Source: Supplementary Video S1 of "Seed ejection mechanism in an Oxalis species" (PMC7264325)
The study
The authors use high-speed filming, microscopy and mechanical analysis to study how an Oxalis species (probably Oxalis corniculata, not definitively identified) launches its seeds. The fruit has five valves around a central axis. Each valve holds several seeds inside the pericarp (fruit wall), which has an already existing slit, the pericarp dehiscence. Each seed is covered by an aril, a specialized translucent outgrowth with a smooth outer surface and a rough inner surface.

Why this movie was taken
It is the basic record of one seed being ejected from an intact fruit. Ripe fruits collected in Qingdao, China, were fixed vertically on a test bed at 25 °C; the methods say a syringe needle was used to touch the bottom of the fruit. Single greyscale view, no stain or marker, no printed clock or scale bar. The matching figure was recorded with a Phantom V2512 camera at 31,000 frames per second; the real time between frames of this file is not stated, and some frames are repeats.

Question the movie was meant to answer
How do the pericarp, aril and seed move during a single ejection, and how fast does each stage happen?

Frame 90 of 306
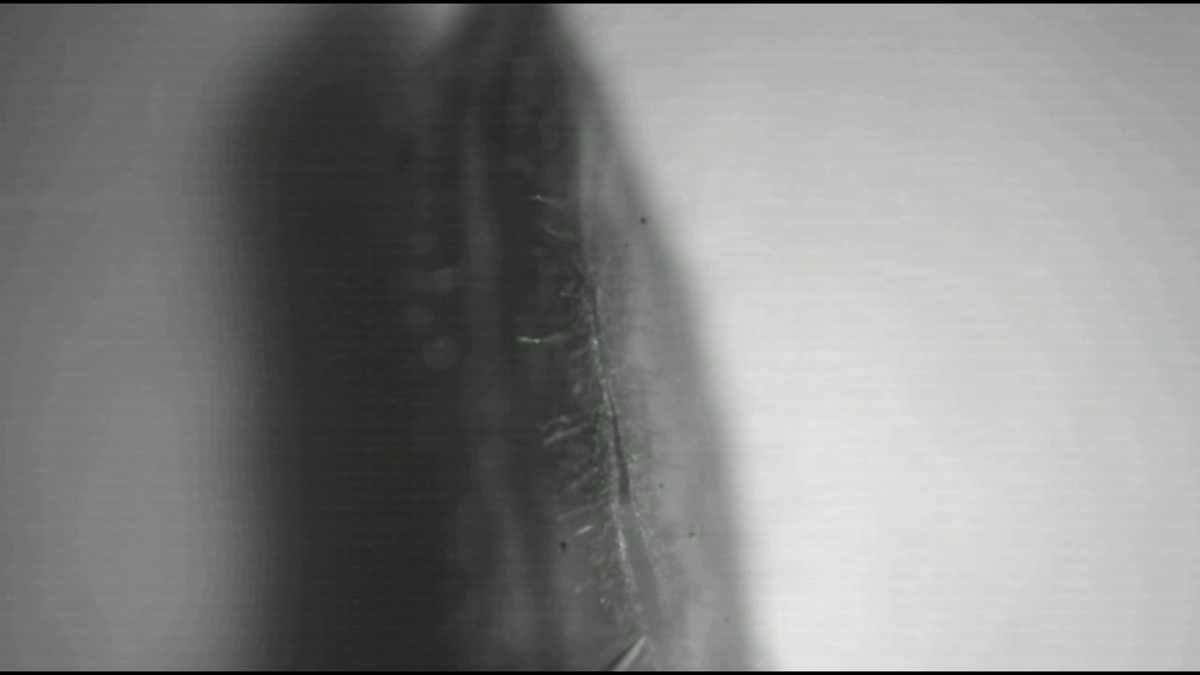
This is a ripe Oxalis capsule just before it fires, with its energy stored but not yet released. Each of the five valves encloses a file of seeds, and each seed sits inside its own aril. The usual account for such fruits, not tested by this frame, is that the aril's turgid inner cells push against a stiffer outer layer, so the coat is strained like a spring and turns inside out when it tears. A review instead groups Oxalis acetosella with fruits whose drying wall squeezes the seed out (PMC4959704). A companion film from this study favours the aril: a seed isolated in its aril, with no pericarp around it, splits its coat and is thrown. The fruit wall may therefore be mainly a container with a ready-made exit. The experiment asks how a light touch triggers this release, and how fast wall, aril and seed each move.

Here the valve facing us is intact, and its dehiscence line runs lengthwise between two lips fringed with hairs. The lips already part slightly: a narrow dark gap widens downward into a smooth grey strip, perhaps the aril or seed surface pressing from beneath. No seed or torn aril protrudes, so no ejection is visible at this slit yet. The pointed object at the lower end of the slit is probably the syringe needle, although one frame cannot show whether it is pressing on the wall.

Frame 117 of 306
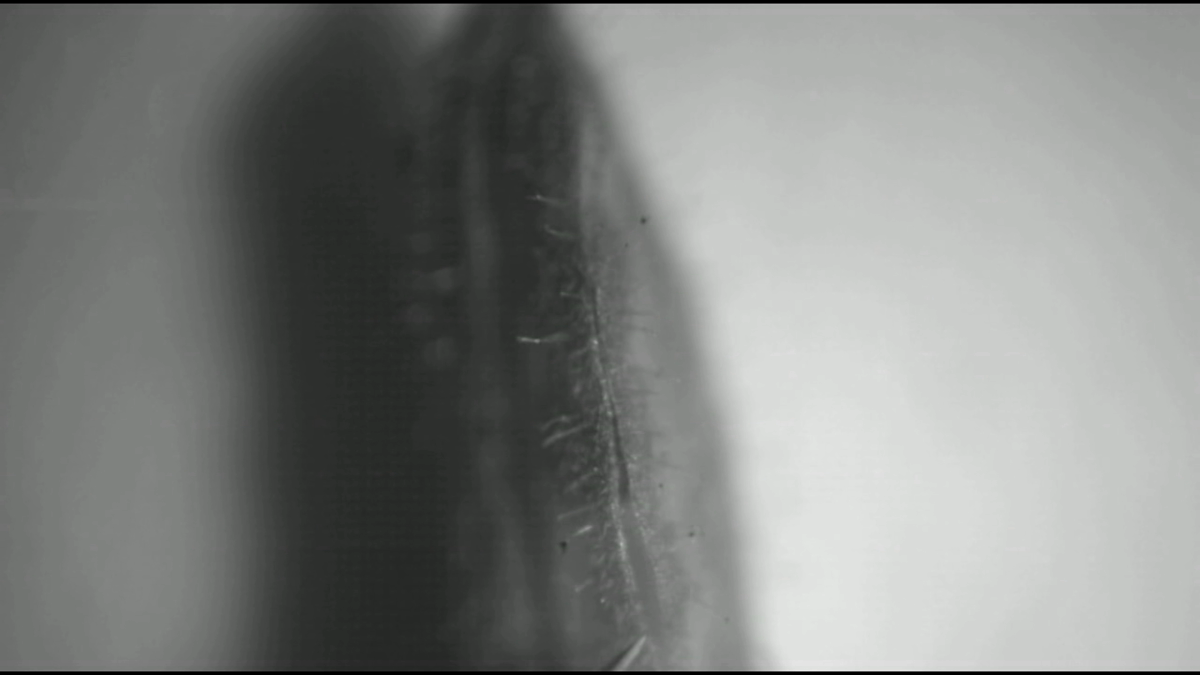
The capsule is still holding its load: nothing has visibly moved, so its stored energy remains unreleased. The lips of the dehiscence line stay the same distance apart, the hairs along them keep their positions, and the outer wall of the valve does not bulge. Any strained aril beneath is therefore not yet pushing the slit open by an amount we can see, and the partial gap noted earlier looks like a standing feature of the ripe fruit rather than an opening in progress.

The probable needle is also still, so there is no sign of a fresh push on the wall. A small tear or slow stretching of the aril could be under way out of sight. The stillness is weak evidence about stability, because some frames are repeats and, if the others play at the camera's recording rate, this interval lasts under a millisecond.

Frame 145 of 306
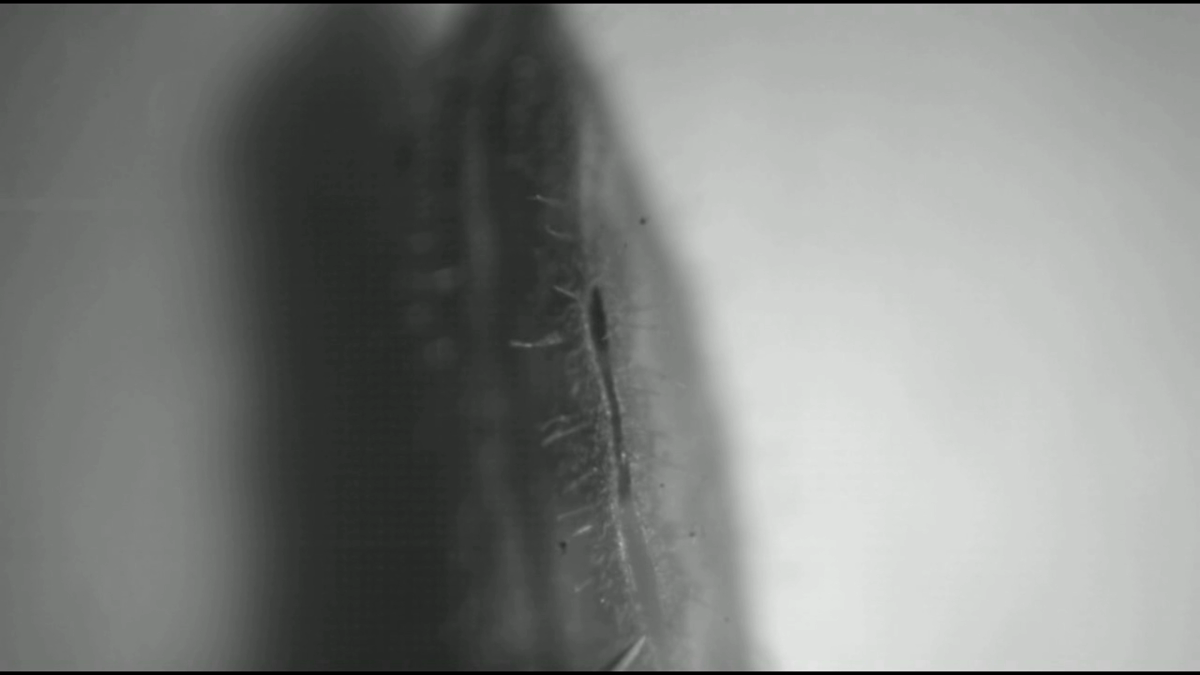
The capsule has begun to fire: the lips of the dehiscence line are being forced apart at one spot, probably by a single aril releasing its strain beneath them. After a long stillness, the upper part of the slit, previously shut to a fine line, opens into a dark lens within the last few frames. The hairs rooted on the lip beside it are carried outward and tilt with the tissue.

The opening tapers toward the older gap, while the slit below, the probable needle and the outer contour of the valve stay put. A wall-wide contraction or the needle prying the lips should move more of the valve, so a local push from inside fits better, with the pericarp yielding along its ready-made seam. The dark interior may be the seed or just the shadowed cavity; neither a seed nor a torn aril has clearly emerged. The trigger remains unseen, since no fresh needle movement precedes the opening.

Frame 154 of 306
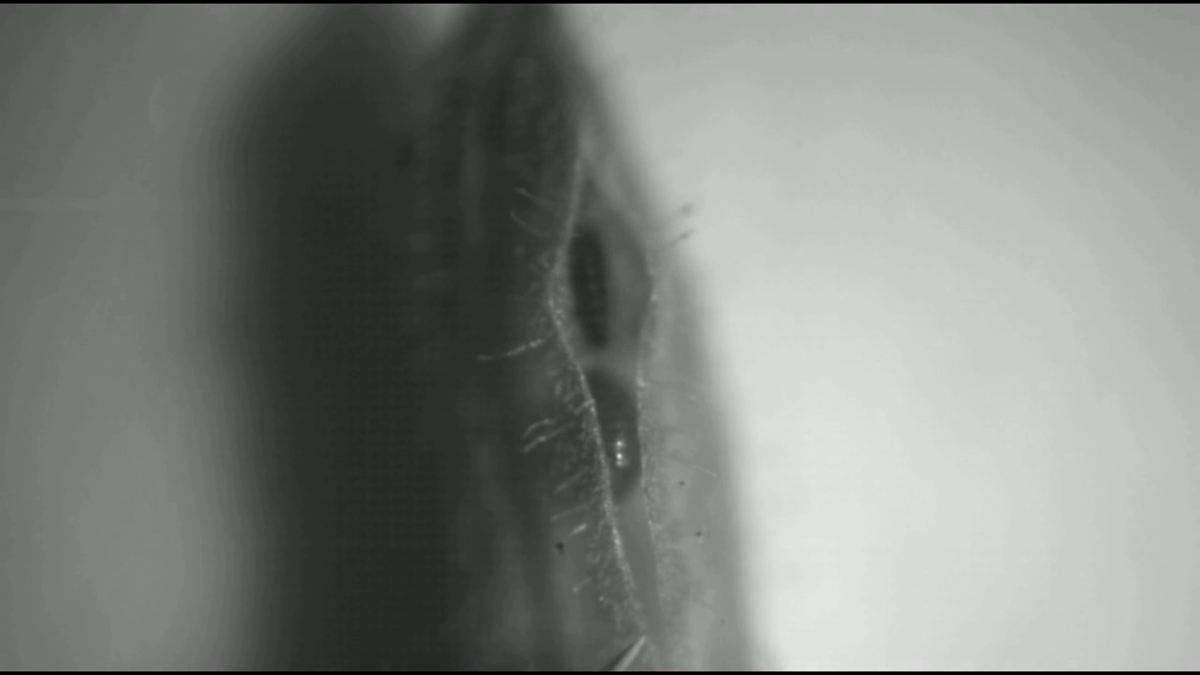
The seed is now being pressed out through the seam, and the pericarp lips spread around it. Between them lies a dark oval with cross-bands, which fits the transverse ridges of a seed coat, so my earlier alternative of a shadowed cavity now looks less likely. A smooth grey area widens between the oval and the opposite lip. It could be clear aril or simply the inner face of the parting pericarp, because it spreads exactly as the lip swings back while the oval grows more slowly.

Parting is greatest beside the seed and fades toward the needle, which stays still; the outer lip swings far enough that its hairs project past the valve's edge. The lips move farther in each of the last steps than in the first ones, so the opening is speeding up. Below a grey bridge, a glinting, smooth surface is probably a neighbouring aril, uncovered but not moving outward.

That neighbour carries a sharp highlight, as an intact, glossy aril would, whereas the oval shows none. In the companion film of an isolated seed, the highlight disappears as the aril splits. The firing aril may therefore already have torn, though no torn or inverted edge is visible and a different viewing angle could also hide a highlight.

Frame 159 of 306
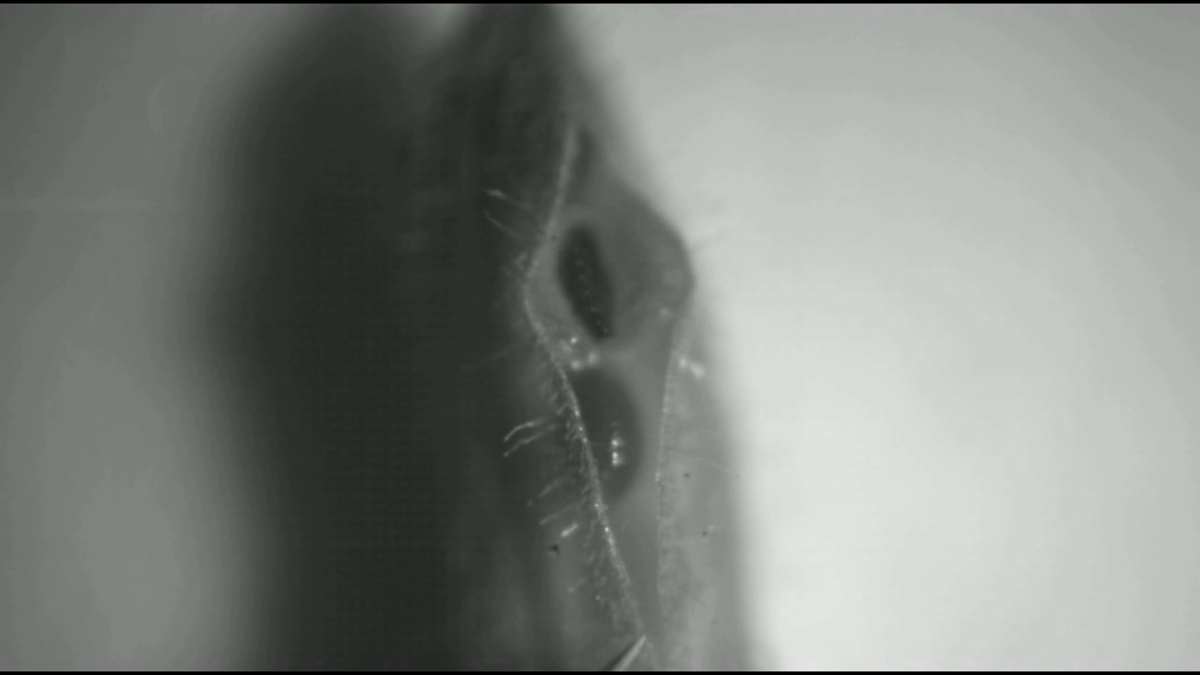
The firing aril keeps wedging the seam open, and the pericarp is now pushed out into a bulge past the valve's former edge. Hairs project from this bulging contour, so it is probably the turned-back lip rather than the aril itself. At the same height the dark outline on the fruit's shaded side swells outward too. If that is the fruit's own shadow, as its blurred edge suggests, the wall is being lifted toward us as well as sideways.

The neighbouring seed gives a useful comparison: the retreating lip uncovers its smooth, rounded side, but its glint stays put, so its aril is probably intact and still loaded. There the dark seed shows through a clear, glossy coat, whereas the firing seed is a sharply bounded, ridged oval with cloudy tissue beside and below it. That contrast suggests bare seed coat seen through a split in the aril.

The oval widens slightly and tilts by several degrees, consistent with the seed beginning to turn as the aril's tissue expands behind it. Bright specks gathering along the cloudy tissue's lower margin could be released fluid or exposed rough inner surface. The seed has not left.

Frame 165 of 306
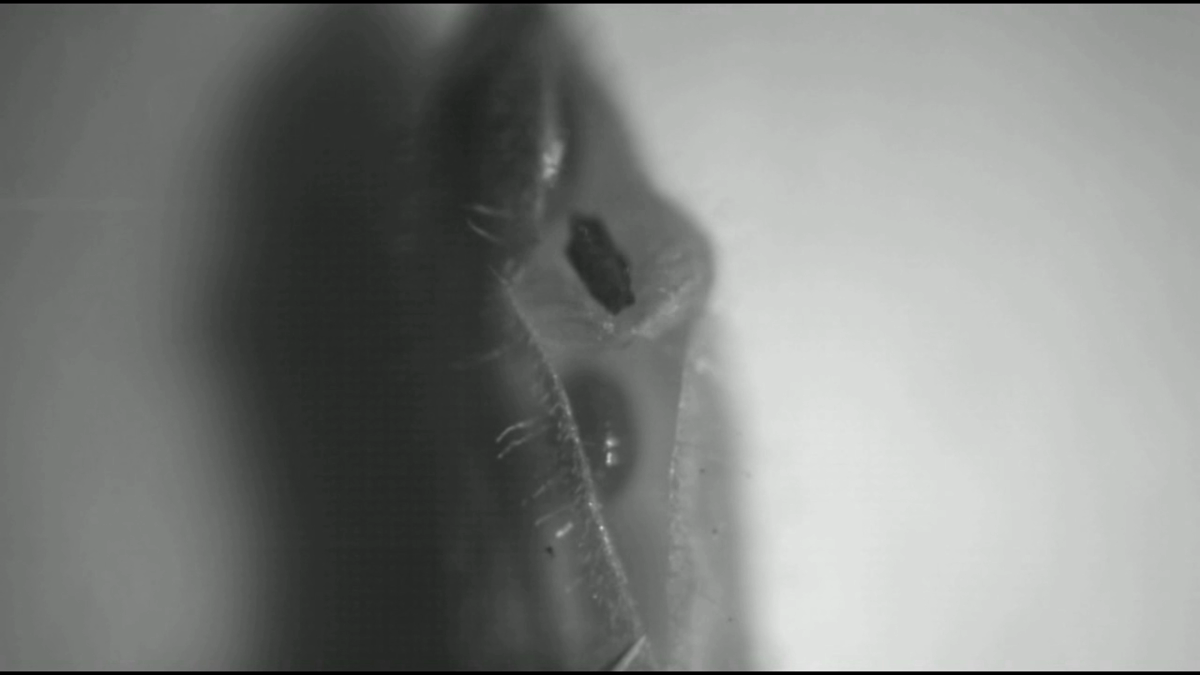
The aril is now probably folding back around its seed, and the seed is coming free and starting to move while still held between the pericarp lips. The seed's outline changes from a smooth oval to a serrated body whose tilt roughly doubles, as expected if the transverse ridges of a bare seed coat are now seen in profile. A torn aril edge framing the seed could also look jagged, but an isolated seed in the companion film shows the same serrated outline once its coat has split.

Around it, the cloudy coat becomes creased, and the bright specks along its lower margin spread into streaks that stay with the tissue. This favours folds of wet or rough inner aril surface over the freed droplets I suggested earlier. The seed drifts away from the needle by about a fifth of its own length over the interval, with steps that lengthen toward the end, so it is already gaining speed as the aril deforms.

The hairy lip bends farther outward, but the neighbouring aril keeps its shape and glint, shifting only slightly with the wall. A bright highlight also appears beside the lip toward the fruit tip, either on the bent lip or on another covered aril. Release remains confined to one seed, which has not launched.

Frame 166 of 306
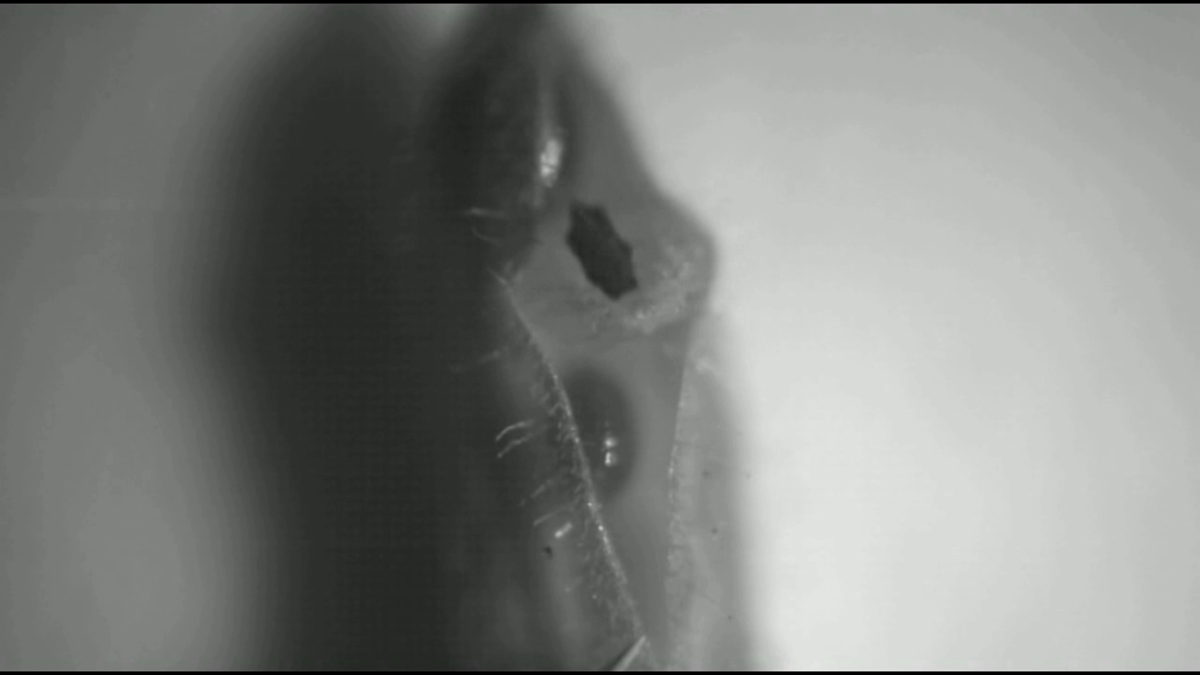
The seed's launch is gathering pace while the seed is still over the open seam. Over this single frame step it slides along the slit, away from the needle, by about 14% of its own length, nearly twice the step before, keeping its tilt and size. The hairs, lip edges and neighbouring aril barely move, so the wall is not carrying it.

Its serrations are now crisp along both flanks, and a uniform cloudy gap opens between its lower end and the bright rim of the coat. A rigid outline that slides away from that rim favours a bare, ridged seed over the torn aril edge I offered as an alternative.

The rough, glistening tissue spreads around the seed's outward side. This fits an aril folding back and pushing from below and behind, and a step that lengthens means the push is still acting. Any thrust toward the camera would be hidden in this one step.

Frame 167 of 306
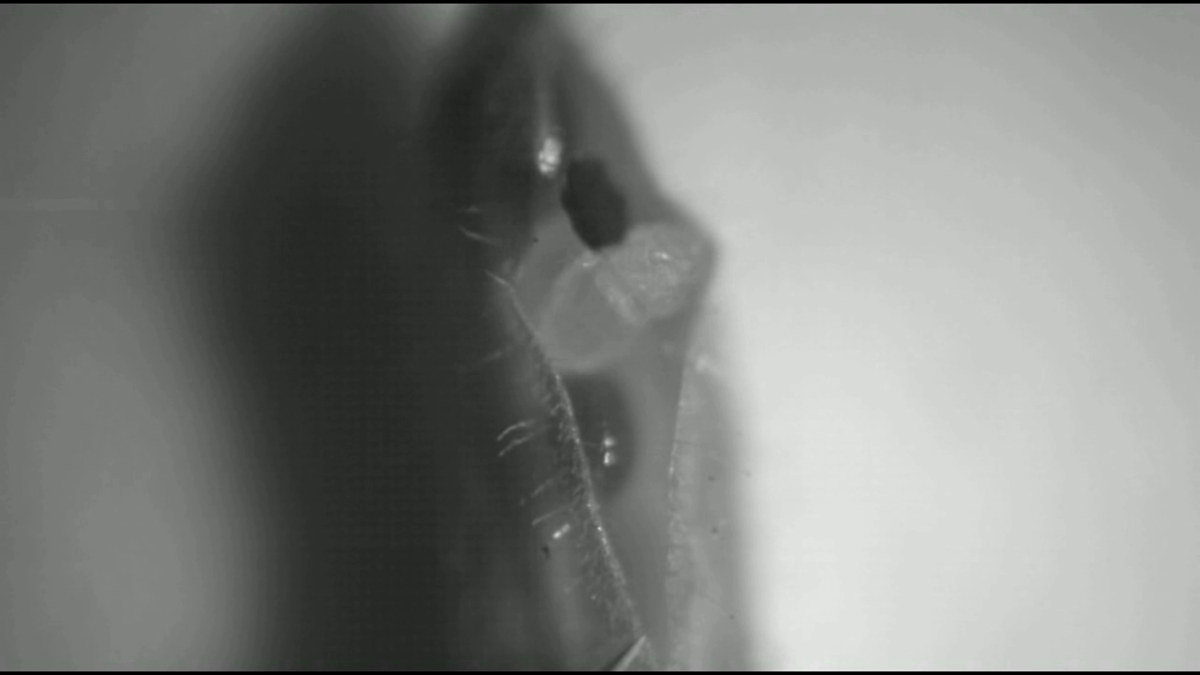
The aril has now changed shape abruptly, probably completing its turn inside out, and the seed is leaving it. The creased, cloudy tissue is replaced by two pale lobes. The outward lobe is coarsely granular, as expected if the rough inner surface now faces out; the other is smoother, with a bright rim like a rolled edge, and overlaps the top of the neighbouring seed. This step is about twice as large as its neighbours throughout the picture, as happens at every sixth frame, so one recorded image has probably been dropped and the change took up to two recording intervals.

The seed moves away from the needle by almost half its length, or roughly a quarter per interval if one image is missing, so it is still speeding up. Its lower end now sits where the lobes meet, consistent with a push from behind. Its blurred serrations and broader shape suggest rotation or travel out of focus. A dark patch also grows upward along the shaded outline of the fruit, probably the seed's shadow as it rises off the valve.

The lips, hairs and neighbour's glint barely move, so the aril, not the wall, supplies this stroke. The projecting contour stays put around the reshaped aril, as expected if it is displaced pericarp.

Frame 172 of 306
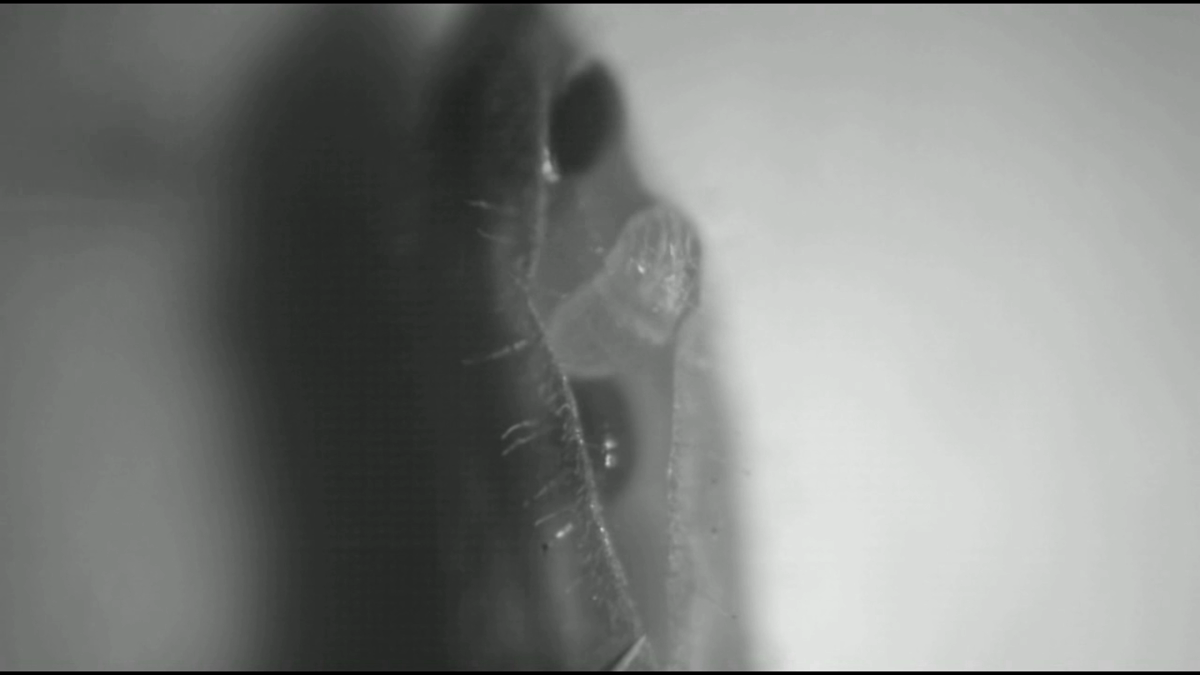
The seed is now in flight, clear of its aril, and the aril's working stroke appears to be over. After a repeated frame, the seed moves away by about 26% of its length in each step. That even pace, slightly above the average of the previous stroke, fits a seed that has finished accelerating and is coasting. Its tilt passes through upright to the opposite side, so it is spinning. Rotation and defocus could both explain why its ridges fade into a smooth oval.

The seed's shadow now shows the hidden direction. A dark patch leaves the fruit's shaded outline and slides sideways several times farther than the seed does, so the seed is also travelling outward, toward the camera, as well as toward the fruit tip.

Short bright streaks briefly join or trail the seed across the gap, then break into faint specks. They are probably aril fluid pulled into strands or droplets, so some liquid may be shed after all.

The spent aril stays in the seam, and its outward lobe develops lengthwise, glistening folds, consistent with exposed inner tissue settling after eversion. The hairy lip moves back inward and the valve's bulge recedes, suggesting the pericarp was stretched elastically and is recoiling. The neighbouring seed remains loaded.

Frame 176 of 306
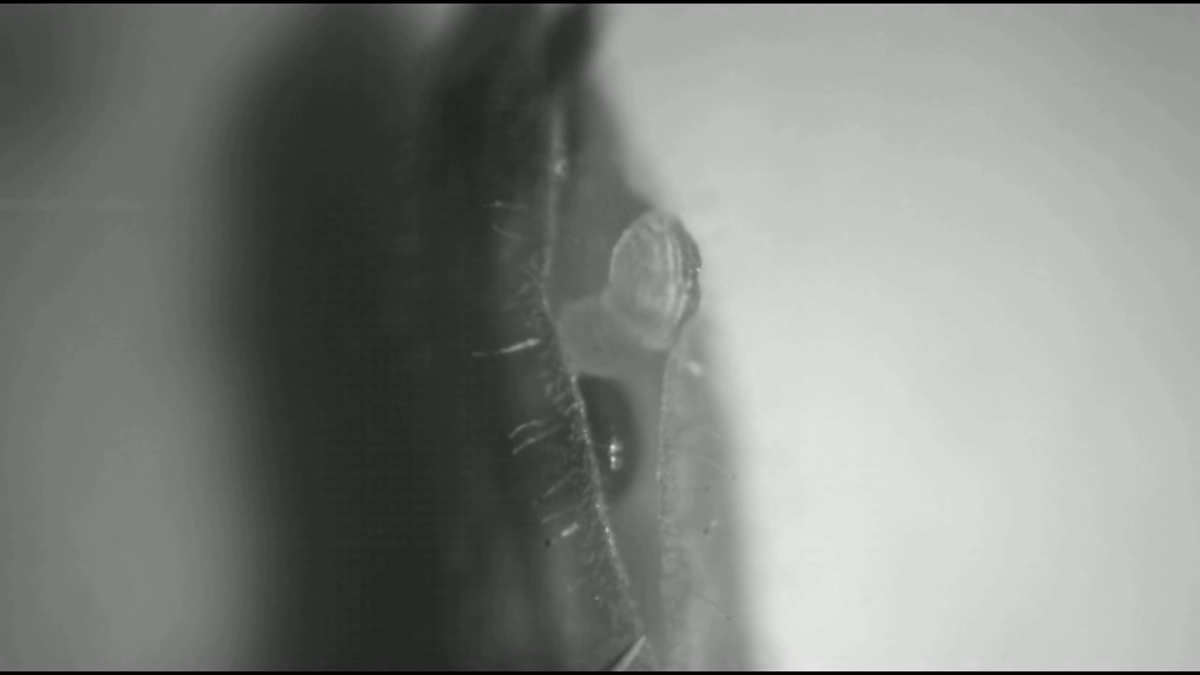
The fruit wall is recoiling now that the load has gone, while the seed coasts out of view. The hairy lip keeps swinging inward with its hairs and the opposite lip moves back toward it, so the seam narrows from both sides. This two-sided return strengthens the reading that the pericarp was elastically displaced rather than driving the throw. It proceeds in many small steps, unlike the aril's abrupt change of shape, so the wall relaxes more slowly than its motor fired.

The seed still advances by about a quarter of its length per step, once a doubled step beside a repeated frame is allowed for, so it has barely slowed. Its shadow slides far from the fruit toward the edge of view while the seed itself shifts little sideways, showing continued flight toward us. The seed looks narrower and more blurred, which fits continued spinning and travel out of focus.

The spent aril stays wedged in the seam. Its outward lobe becomes rounder, its scattered glints fade and its creases gather into long ridges along the outer side. The everted tissue is probably settling or twisting as the lips close on it, although a changing reflection angle could contribute. The neighbouring seed keeps its glint and shows no sign of firing, so this recoil has not triggered it.

